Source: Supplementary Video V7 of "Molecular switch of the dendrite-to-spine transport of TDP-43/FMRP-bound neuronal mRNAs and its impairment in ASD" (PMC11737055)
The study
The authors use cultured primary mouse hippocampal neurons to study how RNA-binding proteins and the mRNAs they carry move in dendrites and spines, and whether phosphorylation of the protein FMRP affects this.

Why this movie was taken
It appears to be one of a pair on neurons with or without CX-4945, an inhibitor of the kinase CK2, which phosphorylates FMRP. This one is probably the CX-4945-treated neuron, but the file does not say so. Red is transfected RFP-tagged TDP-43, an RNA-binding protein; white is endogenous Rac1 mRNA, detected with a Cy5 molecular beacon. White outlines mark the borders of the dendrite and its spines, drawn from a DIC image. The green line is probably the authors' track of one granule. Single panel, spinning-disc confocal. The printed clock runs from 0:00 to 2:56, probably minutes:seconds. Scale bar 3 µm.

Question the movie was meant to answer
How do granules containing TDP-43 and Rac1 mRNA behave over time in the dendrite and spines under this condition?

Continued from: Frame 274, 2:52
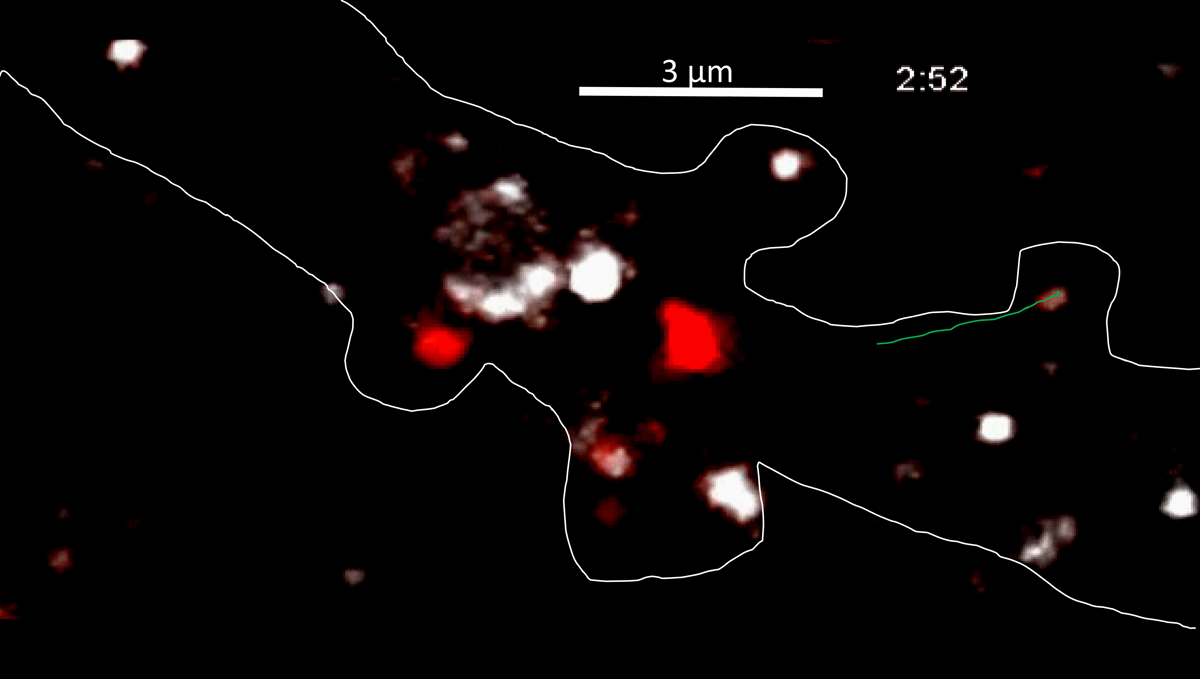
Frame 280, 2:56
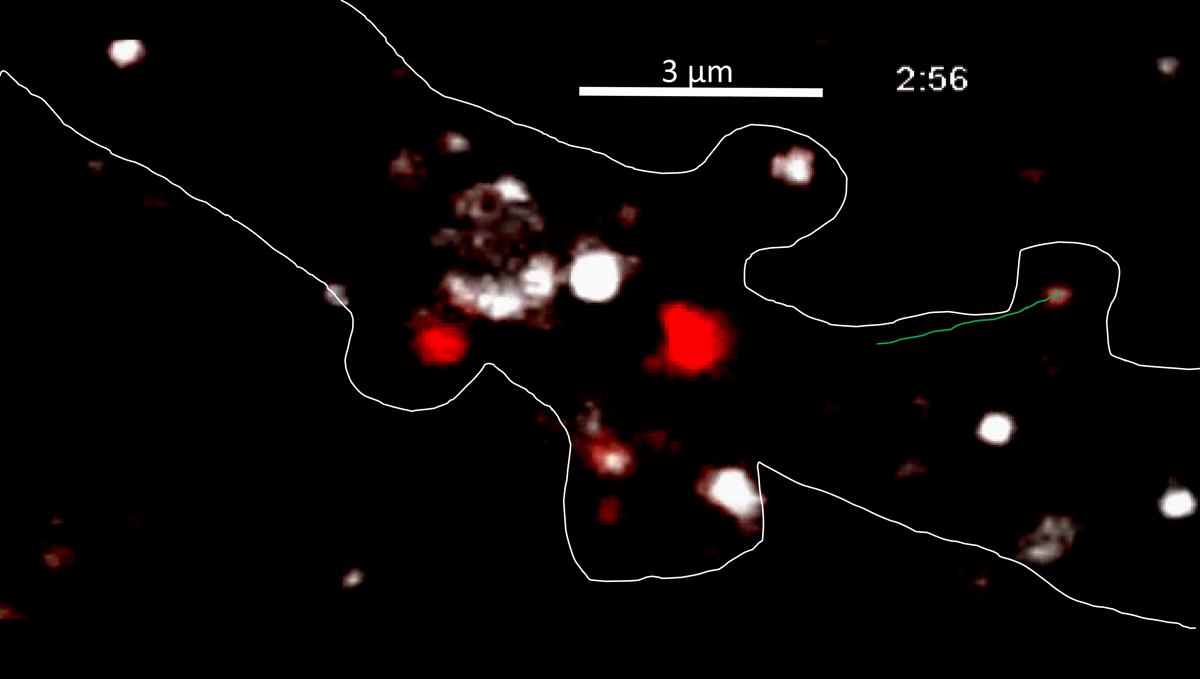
The small TDP-43 granule stays just inside the tracked spine, shifting by only about 0.1 µm in 4 s, no more than its earlier jitter. It has not slipped back, but so short an interval cannot distinguish capture by spine actin from another pause. It also sits nearer the entrance than the tip, so the movie shows entry, not delivery to a synapse. Its paler core persists, which supports some Rac1 mRNA on board.

The upper-spine granule opens again from a compact particle into adjoining lobes within the head. This quick reversal fits several loosely held particles turning or shifting in depth, not lasting compaction. The shaft granules, partial ring and Rac1-poor TDP-43 body stay anchored.

Over the whole movie, most granules rearrange in place while one small granule creeps, pauses and enters a spine. Beacon signal for Rac1 mRNA has at least doubled since 0:10 in every well-separated granule, moving or not, so brightening alone does not show that a granule gained mRNA. If CX-4945 is present, CK2 inhibition does not abolish entry; whether it changes its frequency or speed needs the paired control and more neurons.

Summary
This dendrite holds most of its Rac1 mRNA in anchored granules with TDP-43, while a small minority move. The bright compact granules, and the shaft cluster that with an opposing cap outlines part of a ring, keep their places from 0:00 to 2:56, probably tethered to cytoskeleton or organelles. Granules already in spines rearrange but stay there: the upper-spine granule fades by 0:26, recovers unevenly, then repeatedly opens and compacts. Beacon signal for Rac1 mRNA at least doubles after 0:10 in every well-separated granule, so focus, beacon access or display probably contributes.

TDP-43 also forms a Rac1-poor body in the shaft, appearing near 0:14, growing until about 1:47, levelling off and dimming slightly after 2:27. A second such body, at a short protrusion, dims by 0:26 and then regains signal. No particle visibly feeds the growing body, so recruitment of soluble protein is plausible.

One small TDP-43 granule, a candidate from 0:59, creeps about 1 µm along the dendrite edge between 1:14 and 1:39, reaches the tracked spine's base by 2:03 and stalls. From about 2:39 it moves inside, arriving by 2:52 and remaining at 2:56. Its slow, interrupted movement fits brief motor engagement or actin-based transport.

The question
The movie answers partly. Under this condition most TDP-43 and Rac1 mRNA granules stay put and rearrange locally, as comparison of 0:00, 1:39 and 2:56 shows. Slow entry of one small granule into a spine is supported by 1:39 (approach), 2:27 (pause at the base) and 2:52–2:56 (inside). Its early identity relies partly on the authors' track. A Rac1 mRNA core travels with it from 1:39, with brief fading, so it probably carries some of this message.

The movie cannot show what CX-4945 does, because treatment is unconfirmed and this is one dendrite with one entry. In a neuroblastoma line, CX-4945 lowered FMRP phosphorylation after hours rather than minutes [PMC5116651], so the treatment time also matters. FMRP phosphorylation and translation are not reported here. The paired control and many tracks are needed.

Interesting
1. Rac1 mRNA lines an incomplete ring about 1.3 µm across (parts visible at 0:00, clearer by 1:14). Weak speckled signal later appears inside it, so it is not plainly hollow. Granules may coat a late endosome or lysosome, or the ring may be a chance cluster. Confidence is low; LAMP1 co-labelling with z-stacks would test this.

2. The growing TDP-43 body excludes detectable Rac1 mRNA (0:26–1:47). It could be a condensate with other transcripts, or an overexpression aggregate. TDP-43 spots outside the dendrite brighten with it until 1:14 but fade after 1:43 while it holds its signal. Confidence is high in the growth of signal but low in the cause, since rising into focus remains possible. FRAP, total-RNA labelling and endogenously tagged TDP-43 would help.

3. The upper-spine granule shifts from TDP-43-rich at 0:00 to Rac1 mRNA-dominated by 1:39 and 2:56, in two steps: TDP-43 falls by 0:26, and Rac1 mRNA signal rises later, doubling at 1:22–1:27. Partners may exchange while mRNA stays in the spine. Confidence is low, because beacon signal also rises in anchored granules, and focus, saturation or particle replacement could mimic exchange. Two-channel intensity traces in z-stacks, photoactivatable TDP-43 and a non-binding control beacon would test it.

